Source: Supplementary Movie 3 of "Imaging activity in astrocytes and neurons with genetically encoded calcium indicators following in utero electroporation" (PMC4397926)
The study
The authors build plasmids carrying GCaMP calcium indicators, deliver them to embryonic rat brains by in utero electroporation with the piggyBac transposon system, and test them by imaging astrocytes and neurons in brain slices.

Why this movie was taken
It tests the indicator in an acute cortical slice from a young rat (postnatal day 34), electroporated as an embryo (day 13.5–14.5). Transfected cells express Lck-GCaMP6f, a calcium sensor targeted to the plasma membrane (green, brighter when calcium rises). No stimulus is described; slices were kept in warmed (32°C) artificial cerebrospinal fluid. Two-photon imaging, at least 30 µm below the slice surface. Single panel; the paper identifies the upper right cell as an astrocyte and analyses it as its example cell. The printed clock runs from 0 to 129.69 s over 100 frames, about 1.3 s apart. Scale bar 50 µm.

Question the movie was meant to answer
Does calcium change in astrocytes of an unstimulated slice, and if so, where in the cell, how often and how strongly?

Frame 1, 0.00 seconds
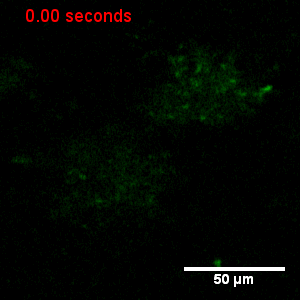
Two or more cortical cells sit unstimulated in the slice, and their membranes carry the calcium sensor. The paper identifies the brighter one as an astrocyte. Its hazy territory, about 60 µm across, fits a protoplasmic astrocyte, whose branches divide into leaflets too fine to resolve here, so they merge into a haze. A dimmer, similarly diffuse territory beside it is probably a second astrocyte, and part of another signal lies at the field's edge.

In other work, astrocytes signal less by electrical spikes than by local calcium rises, fed by internal stores (often through IP3 receptors), by entry across the plasma membrane and by mitochondrial release (PMC8533159). These can stay within a stretch of process or spread through the cell. The Lck anchor holds GCaMP6f at the membrane, so it reports well from thin processes, where membrane is plentiful relative to cytoplasm. The experiment asks whether such rises occur without a stimulus, and where.

At this moment the example astrocyte is mostly dim, with scattered patches a few micrometres wide and one brighter short process at its outer edge. These could be calcium microdomains already active, or simply thicker branches with more sensor-bearing membrane. Only change over time can separate the two.

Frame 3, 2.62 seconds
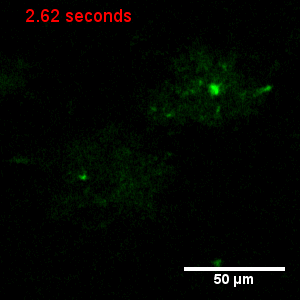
The example astrocyte produces a local calcium rise without any stimulus. A spot near the middle of its territory, no brighter than the surrounding haze at the start, lights up within 1.3 s, then brightens to about five times its starting signal and widens to about 6 µm, while the haze stays dim. The probable second astrocyte has its own smaller hotspot, faintly visible at the start, which more than doubles within 1.3 s.

Such a fast, confined rise fits a few neighbouring release or entry sites opening together. Released calcium can recruit more IP3 receptors, which would explain the growth, while buffers and pumps limit the spread; the source cannot be told from the sensor alone. The spot could be a thick branch or part of the soma.

One starting patch, in the upper part of the example astrocyte, becomes a streak about 9 µm long at 1.31 s and is gone by 2.62 s, so a stretch of branch was briefly active. Other starting patches have dimmed and new ones have appeared, though the smallest are close to noise. The outer process stays bright, fitting dense membrane or sustained calcium. Because it and the territory hold their place, a focus shift is unlikely.

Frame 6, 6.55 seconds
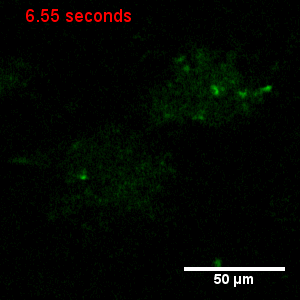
The example astrocyte is now scaling back its central calcium rise while separate sites become active. The hotspot dims and shrinks within about 4 s to a small curved remnant, still about three times as bright as at the start. Release or entry has probably slowed, with pumps returning calcium to the stores or out of the cell, but the site has not returned to its first level. GCaMP6f releases calcium within tens of milliseconds in vitro (PMC5138832), so this decline probably reflects clearance more than sensor lag.

As the centre fades, a site about 14 µm away, toward the bright outer process, lights up and strengthens. A patch at the territory's lower edge follows, then two spots at its upper edge, these last seen in only one frame so far. The first site could have been recruited along a connecting branch, but no continuous front travels from the centre, so independent microdomains fit at least as well.

The probable second astrocyte's hotspot stays lit with little change, suggesting sustained calcium there. Neither cell shows a whole-territory rise.

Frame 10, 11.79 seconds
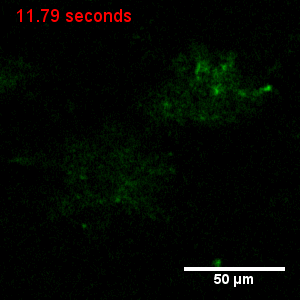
The example astrocyte begins a regional calcium rise in the upper part of its territory, while its lower half changes little. Haze there strengthens from about 9 s. By now a streak some 7 µm long is lit, at the place that flashed at 1.31 s, with a second patch about 12 µm away and brighter haze between them. Neighbouring branches and their leaflets are probably active together, through calcium spreading along shared branches or a common local trigger such as transmitter or ATP. No moving front is resolved at 1.3 s per frame.

The two earlier upper-edge spots fade within about 3 s, as brief microdomains would. The central remnant, however, holds nearly steady, well above its first level; because the spot was indistinct from haze at the start, lingering calcium fits better than dense membrane alone.

The probable second astrocyte's hotspot collapses between 7.9 and 9.2 s, back to about its first level, so it was largely a calcium signal lasting several seconds, not fixed membrane.

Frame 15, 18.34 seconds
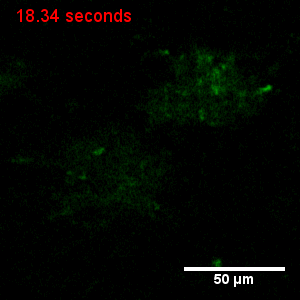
The example astrocyte's upper rise breaks up instead of spreading through the cell, so it was a cluster of neighbouring microdomains. The upper streak persists at 13.1 s but has faded by 14.4 s, and the central remnant brightens briefly alongside it. Activity then occupies the gap between the centre and the second upper patch, forming a column about 12 µm long by 17.0 s that has weakened by now. Neighbouring sites may be recruiting one another along a shared branch, with clearance or refractory release sites ending each rise; separate local triggers would look similar.

Beyond the upper edge, a fine process probably belonging to this cell flickers, peaks at 17.0 s and dims. The outer process stays bright but fluctuates from frame to frame, peaking at 14.4 s, so some of its signal may be calcium.

The probable second astrocyte starts its own rise: a spot appears at 15.7 s and grows over about 2.6 s to some 6 µm long, while its surrounding haze hardly changes. Nothing visible links it to the first cell's activity, so independent signalling is likely.

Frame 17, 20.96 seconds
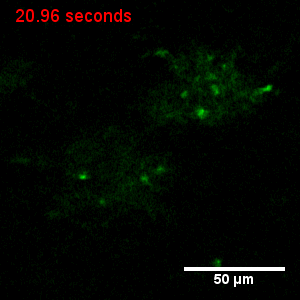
The example astrocyte shifts its activity away from the upper column, which fades into small patches, and starts a separate rise in its lower half. A faint site about 14 µm from the centre strengthens through 19.65 s and is now a compact spot about 5 µm wide. No bright path joins it to the centre, so local release or entry fits better than a spreading wave. The central site persists, while another spot appears about 15 µm from it, so far in one frame only. The fine process beyond the upper edge dims and then lights again over a longer stretch, suggesting that a site can be re-engaged within seconds. The outer process brightens by about a quarter between 18.34 and 20.96 s, so it carries calcium changes and is not only dense membrane.

The probable second astrocyte loses its earlier rise by 19.65 s, about 4 s after it began. Three other sites, up to nearly 40 µm apart, then strengthen together while a fourth fades and the haze stays dim. Shared local input, such as ATP or transmitter, could activate separate branches, but chance overlap remains possible. Both territories hold their place, which argues against a focus shift.

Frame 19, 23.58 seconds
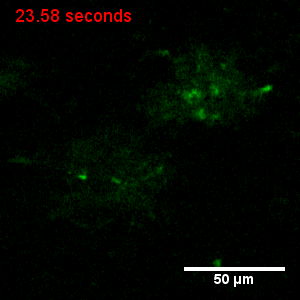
The example astrocyte dims its lower site and recruits a larger one beside its centre. The lower spot peaks at 22.27 s at about 7 µm wide, then dims and shrinks within one frame as a weaker spot shows about 7 µm along. The small spot beside the centre, now confirmed over three frames, gives way at 23.58 s to an irregular patch about 8 µm wide, spreading toward the centre. Calcium from the small spot may have triggered neighbouring release sites, although a separate adjacent source fits too. The lower site's dip suggests that clearance can overtake supply within seconds. The fine process beyond the upper edge lengthens, then dims.

The probable second astrocyte's sites diverge: the left-hand one dips and recovers, while of the neighbouring pair one disappears and the other weakens. A new short streak lights between them. This weakens my suggestion of shared input and favours local control, though the pair, now joined by a faint line, could share a branch.

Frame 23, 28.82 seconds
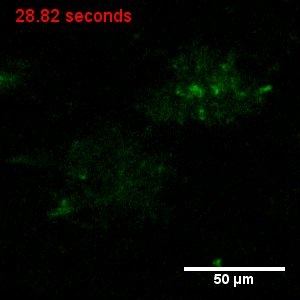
The example astrocyte re-engages its lower site. The spot brightens and widens by 24.89 s, when a band of raised signal about 10 µm long joins it to the patch beside the centre. Calcium or IP3 may be passing along a shared branch, but the band shows no direction and has faded by 26.20 s. The two sites then part: the patch weakens while the lower site stays bright, then at 27.51 s the lower site collapses within one frame as the patch rebuilds. Local supply and clearance therefore probably set each site's timing, even if they briefly share calcium. The central remnant persists, while the fine process beyond the upper edge goes dark. The outer process loses about a quarter of its signal between 24.89 and 28.82 s, ending a brighter, fluctuating spell of some 20 s, so part of its brightness was calcium.

The probable second astrocyte quiets its left-hand site and middle streak by 26.20 s. At 28.82 s it abruptly lights a new region about 11–13 µm long at its lower edge, probably a peripheral branch activated along its length within 1.3 s. In the same frame the partly visible cell or process at the field's edge brightens too.

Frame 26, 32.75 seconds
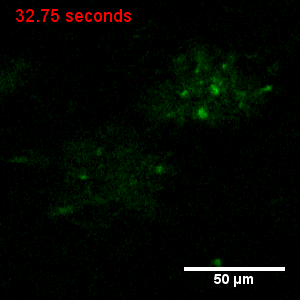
The example astrocyte reactivates its lower site repeatedly, so the collapse at 27.51 s was a pause. The site relights to about 6 µm wide by 30.13 s, dims at 31.44 s and is bright again now. Such pulsing fits repeated local release followed by clearance or brief channel inactivation, though repeated entry or local input would look similar. Sampling every 1.3 s could miss pulses, so their true rate is unknown. The patch beside the centre disappears by 30.13 s and leaves only faint signal, so the two sites do not simply alternate. The central site stays lit, while a spot about 15 µm to its left lights in one frame, at the place first active at 20.96 s, so that site can recur.

The probable second astrocyte holds its lower-edge streak through 31.44 s, then weakens it: a rise lasting seconds, slower than the lower-site pulses. Its right edge lights a spot, also where one was lit at 20.96 s, as its left-hand site persists. At the field's edge, the partly visible cell or process dims to haze by 31.44 s, so its own transient has ended.

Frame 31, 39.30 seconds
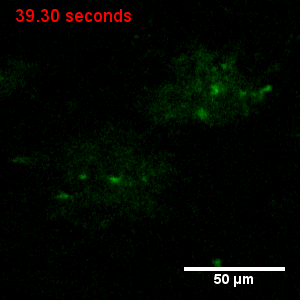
The example astrocyte passes through a burst of simultaneous microdomains and then quiets. At 34.06 s the spot left of centre widens to about 6 µm while a curved stretch, roughly 10 µm long, lights in the upper territory, where the streaks of 1.31 and 11.79 s lay, so this branch is active repeatedly. The spot is gone one frame later and the branch by 36.68 s, so neighbouring sites shut off independently, probably as local release or entry stops and pumps take over.

The lower site instead stays bright through 37.99 s, so rapid pulsing is not its fixed mode. It briefly stretches sideways as a separate patch lights about 15 µm away, then dims. The beaded stretch inward of the outer process brightens modestly, in the region active at 6.55 s, while the outer process itself holds at the lower level it reached at 28.82 s.

The probable second astrocyte loses its lower-edge streak and right-edge spot by 34.06 s. A left-hand process below its persistent spot and a middle site, where a streak lit at 23.58 s, about 25 µm apart, are both lit at 36.68 s, fade together, and return at 39.30 s. Shared input is possible, but two cycles could be chance. Between these cycles, at 37.99 s, a right-hand site active near 21 s relights.

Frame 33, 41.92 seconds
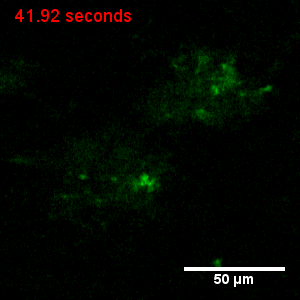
The probable second astrocyte produces its largest rise so far by expanding a single microdomain into a branched cluster. A spot near its right side, seen at 37.99 s and earlier near 21 s, strengthens to about 3 µm by 40.61 s, then becomes a lobed patch some 13 µm wide within one frame. Growth from an already active spot fits calcium recruiting neighbouring release sites on adjoining fine branches, though entry across several leaflets would look similar. The rest of the territory stays dim, so the rise is still contained.

The cell's two sites that had flickered together now diverge: the middle one dims as the left-hand one lengthens to about 12 µm, then collapses. This weakens the case for shared input.

The example astrocyte reactivates its upper region. A patch at the top edge strengthens by 40.61 s, then a band about 12 µm long lights between the upper spot and the centre. It lies some 4–5 µm to one side of the column seen at 17.0 s, so it is probably a neighbouring branch rather than the same one. The stretch inward of the outer process dims while the tip stays bright, consistent with a small calcium transient there.

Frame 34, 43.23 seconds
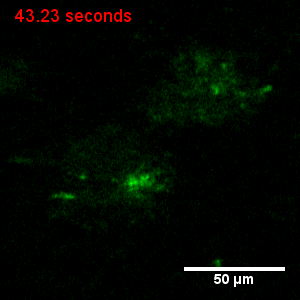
The probable second astrocyte carries its clustered rise into neighbouring branches. The cluster now spans about 20 µm, as its left flank, dim one frame ago, becomes as bright as the original core some 7 µm away. Part of the original right lobe dims while a weaker patch lights just beyond it. Growth next to active sites supports recruitment, with calcium or IP3 reaching fresh release sites as older ones close, though with a single 1.3 s step, staggered local entry could look the same. The rest of the territory stays dim, so this is a regional rise, not a whole-cell one.

The same cell's left-hand process, which had just collapsed, relights along about 11 µm. It recovers within one frame, so its collapse was not lasting exhaustion of its calcium supply.

The example astrocyte loses the band above its centre and nearly all of its lower site, while the central remnant and outer process persist. This cell quiets as its neighbour becomes more active, again favouring independent control.

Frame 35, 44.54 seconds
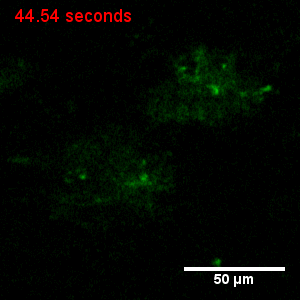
The probable second astrocyte ends most of its regional rise within one frame. The cluster shrinks to a spot about 4 µm wide at the original core, plus a thin, dim line about 13 µm long through the former left flank. The newest part faded more than the core, so my idea that older sites close first as newer ones open looks wrong here. Flank branches may have weaker or shorter-lived calcium supply, with pumps quickly restoring rest. The left-hand process also goes dark after lighting for a single frame, a pulse shorter than about 2.6 s, and the middle site has faded over the last few frames. The persistent left-side spot is unchanged, so this is neither a cell-wide shutdown nor probably a focus shift.

The example astrocyte meanwhile activates its upper-left territory: a patch at the edge and connected strands spanning roughly 13 µm brighten together, probably neighbouring branches, with no order resolved. Its central site also strengthens and extends slightly to the left. One cell quiets as the other becomes active, but a single coincidence does not show that they are linked.

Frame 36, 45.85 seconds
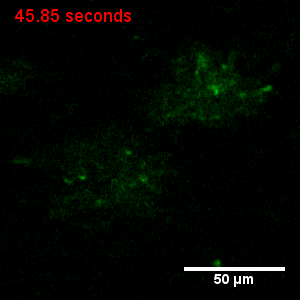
The example astrocyte switches off most of its upper-left rise within one frame but keeps an adjoining part active. The edge patch and lower strands fade to haze, while a patch at the upper edge, about 7 µm long, brightens and a thin strand below it stays lit. Strands that lit together therefore do not shut off together, which fits clearance or release-site closure acting branch by branch. The central site stays bright and loses its leftward extension, so that spread was brief.

The probable second astrocyte finishes its regional rise: the flank line breaks into faint patches and the core dims but remains, again outlasting its surroundings. About 15 µm from the core, a new spot some 3 µm wide lights, so far in one frame, with no bright path between them, suggesting a separate microdomain. On the cell's left side, a faint site brightens into a short curved streak beside the persistent spot. With both cells losing regional signal, the apparent alternation between them is not supported.

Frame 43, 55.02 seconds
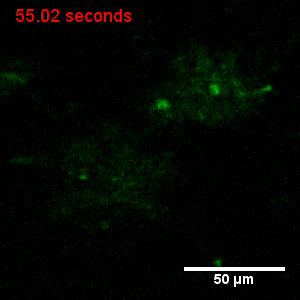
The example astrocyte opens two adjoining sites at the left edge of its territory. The first, at the rim about 33 µm from the centre, is lit at 52.40 s and almost vanishes at 53.71 s. At 55.02 s a larger lobed patch, about 6 µm wide, lights some 5 µm farther in. The activity has therefore moved to a neighbouring stretch rather than pulsed in one spot; local release recruiting the next sites inward is possible, but with a dark frame between, two separate local sources fit as well. The dim territory between edge and centre argues against a spreading wave. Earlier, haze and a spot just above the centre strengthen at 48.47–49.78 s, in the band lit at 41.92 s, and fade by 52.40 s, while the central site stays lit throughout.

The probable second astrocyte falls largely quiet. Its former cluster core is lost by 49.78 s, so even this longer-lasting site was a transient. The isolated spot goes dark, relights at 48.47 s, then fades, confirming a brief, repeating microdomain. Only the left-side spot clearly persists.

The partly visible cell or process at the field's edge lights an elongated stretch of about 12 µm within one frame, its second such rise since 28.82 s.

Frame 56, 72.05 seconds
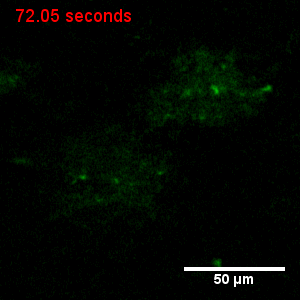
The example astrocyte returns its left-edge activity to the outer of the two sites, then lets it rest. The lobed patch dims by 57.64 s and is gone by 60.26 s. The rim site first lit at 52.40 s relights by 62.88 s as a streak about 8 µm long, shrinks to a spot by 66.81 s, brightens again at 68.12 s and is lost one frame later. Two adjoining stretches thus have separate timing, and recovery within seconds suggests that stores refill or channels reset quickly.

The central site holds as a smaller curved core. A spot about 14 µm to its left lights at 72.05 s, close to the site active at 20.96 and 34.06 s, so some sites seem recurrently excitable.

The probable second astrocyte stays modest: a lower site lights around 60–63 s, fades and weakly returns, and two spots about 22 µm apart, at the middle and right-edge sites used earlier, relight at 72.05 s. At the field's edge, the partly visible cell or process lights again near 64 and 68 s. The second cell's left-side spot and the first cell's outer process persist, so a focus shift is unlikely. Neither cell shows a whole-cell rise.

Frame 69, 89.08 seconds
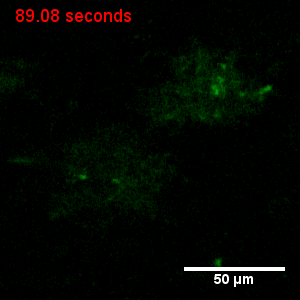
The example astrocyte enters a quieter spell, then flares at its centre. The signal 14 µm left of centre is gone by 74.67 s. A short arc in the upper-left territory lights at 78.60 s; at 81.22 s spots light left of, above and to the right of the centre and below the outer process; at 82.53 s the recurrent upper streak shows again. Each lasts about a frame. At 87.77 s the central site brightens by about a third and stretches to some 6 µm, and one frame later the flare is over while a lobe is lit about 5 µm above it, in the stretch of the 17.0 s column. Calcium recruiting neighbouring release sites is likely, though local entry remains possible.

The centre has stayed bright for over 80 s, as dense membrane in a thick branch or soma would. But it began no brighter than haze, so sustained local calcium must contribute.

The probable second astrocyte quiets: its two spots vanish by 74.67 s. The middle one is faintly relit at 75.98 s, its former partner at 78.60–79.91 s, and the middle one again at 89.08 s, favouring separate control. Its left-side spot persists. Again, neither cell shows a whole-cell rise.

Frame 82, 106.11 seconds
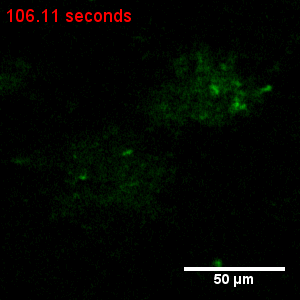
The example astrocyte fires a strong, sustained rise at its centre, then activates a branch region beside it. The lobe above the centre is lost by 91.70 s, leaving a small core. By 96.94 s that core has brightened by about half and widened; it stays bright through 103.49 s and is back to its dimmer patch by 104.80 s. The persistent site thus carries repeated calcium rises of its own.

A cluster about 12 µm away, toward the outer process, begins faintly at 98.25 s, is distinct by 99.56 s and now forms a lobed chain about 12 µm long, outlasting the central peak. Calcium or IP3 passing along a shared branch could have recruited it 1–3 s after the centre, but no bright path joins the two. A spot in the same region also lit alone at 81.22 and 93.01 s, while the centre was at its usual level, so a local source fits better. The surrounding haze changes little.

The probable second astrocyte loses its middle spot by 91.70 s. Its lower site relights from about 93 to 98 s, and other spots are brief, until a streak about 5 µm long lights in its upper part at 106.11 s, at the place of the isolated spot of 45.85 and 48.47 s. Its left-side spot persists.

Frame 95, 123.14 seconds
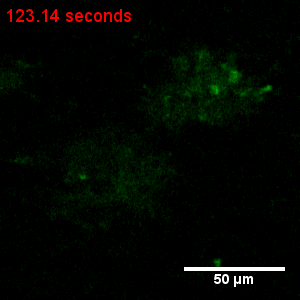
The example astrocyte ends the branch rise beside its centre and later opens a separate one. The lobed cluster stays bright through 111.35 s, changing shape as neighbouring parts strengthen and weaken, and is gone by 113.97 s. Having lasted about 14 s, it probably needed continued release or entry before clearance won. While it is active the centre brightens again, by about a third at 110.04 s, and settles over the next several seconds; the two may share calcium or a trigger, or simply overlap. The central site persists, so losing the cluster does not reset the whole cell. By 123.14 s a patch about 6 µm wide is lit some 12 µm from the centre, toward the upper right. It was not evident at 121.83 s, and no bright path joins it to the centre, favouring a local source.

The probable second astrocyte loses its upper streak by 107.42 s, so that was brief. It then lights a process at least 10 µm long in its lower part from 107.42 to 112.66 s, strongest at its inner end and nearly dark by 113.97 s: a rise of some 5 s confined to one branch. Its left-side spot persists, and neither cell shows a whole-cell rise.

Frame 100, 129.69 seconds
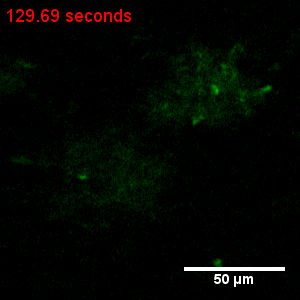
The example astrocyte ends its upper-right rise and opens new microdomains, still signalling locally as the recording closes. The patch shrinks at 124.45 s, brightens again as a more compact spot at 125.76 s and largely fades by 127.07 s, so local supply probably resumed briefly before clearance won. The stretch inward of the outer process brightens at 124.45–125.76 s, then fades by 127.07 s while its tip stays steady. The same place was active at 6.55 s, which strengthens the case for a recurrently active branch beside a membrane-dense end. By 129.69 s a fine process beyond the upper edge is faintly lit, and a forked patch about 6 µm wide appears at the lower edge, so far in one frame.

The probable second astrocyte stays quiet except for its persistent left-side spot. That spot was clearly dimmer at 0 s and at 9–19 s than since about 21 s, so sustained calcium probably adds to any dense membrane.

Over 130 s, unstimulated signalling here consists of local rises lasting from one frame to about 14 s, some recurring at the same sites, plus a few spots that stay raised far longer, with no whole-cell rise. The sensor cannot show whether stores, entry or mitochondria supply them.

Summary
The example astrocyte and a probable second astrocyte signal through small calcium rises in separate parts of their territories. In other work, such rises draw on internal stores, entry across the plasma membrane or mitochondria (PMC8533159), and end as pumps clear calcium; the membrane-anchored sensor shows the rise but not its source. The example astrocyte's central site was no brighter than haze at 0.00 s, lit by 1.31 s and never returned to that level; it flared again at 87.77 s, from 96.94 to 103.49 s and at 110.04 s. A site in its lower half rose from about 19.65 s and relit repeatedly until about 42 s. Two adjoining sites at the edge opposite the outer process were active in turn between 52 and 68 s, and a branch cluster beside the centre lasted from about 98 to 113 s. The outer process itself ran brighter, with fluctuations, from about 4 to 26 s, then fell by about a quarter and stayed steady. The second cell's largest rise grew from one spot into a cluster about 20 µm wide at 41.92–43.23 s, then mostly collapsed by 44.54 s. Neighbouring sites were sometimes recruited together, probably along shared branches, but at no time was more than about an eighth of either territory clearly active. Neither cell showed a whole-cell rise.

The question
Yes: calcium changes in the unstimulated example astrocyte, mainly as microdomains a few micrometres wide in its branches and near its centre. Comparing 0.00, 20.96, 55.02 and 129.69 s shows different sites active within a stable territory; 41.92 s shows a regional rise in the probable second astrocyte. Rises lasted from one frame to about 14 s, and some sites relit within seconds. A strict threshold finds about 50 separate rises in the example astrocyte and about 30 in its neighbour over 130 s, and none in blank tissue; about half lasted a single frame and a typical one covered 7–8 µm². Activity was uneven, with the example astrocyte busiest at about 10–43 s and 97–113 s and much quieter between about 70 and 95 s.

The movie answers "whether" clearly, "where" partly, because soma and fine branches are not resolved, and "how often" and "how strongly" only partly. Sampling every 1.3 s can miss or merge events, counts depend on the threshold, and the brightest sites approach the top of the display range, so amplitudes are approximate (the centre rose about fivefold by 2.62 s). Without a blocker, spontaneous cannot be separated from driven by ongoing synaptic activity.

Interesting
1. Some sites recur, such as the lower-half site (19.65–42 s), an upper streak (1.31, 11.79–13.10, 34.06–35.37 and 82.53 s) and the stretch inward of the outer process (6.55 and 124.45 s). Others, such as the centre, switch on and stay raised. They may be hotspots rich in release channels or mitochondria, or beside active synapses. Recurrence is fairly certain, its cause is not. Test: longer, faster imaging with labelled mitochondria and synapses, plus IP3-receptor type 2 knockout, calcium-free medium or tetrodotoxin.

2. The second cell's cluster grew beside an already active spot, then its newest flank faded while the core outlasted it (41.92–48.47 s). This could mean calcium-triggered recruitment into branches with weaker supply. Confidence is moderate to low, from one event. Test: faster volumetric imaging, with local uncaging of IP3 or calcium at the core.

3. The two territories' active areas were not clearly correlated at the same moment (r about 0.25, within the range expected from time-shifted data), suggesting local control despite the gap-junction coupling known between astrocytes. Both, however, had busier spells in the first 45 s and again around 105–113 s, so a slow shared influence is not excluded. Confidence is low: few events, one plane. Test: cross-correlate many pairs, with and without gap-junction blockers.

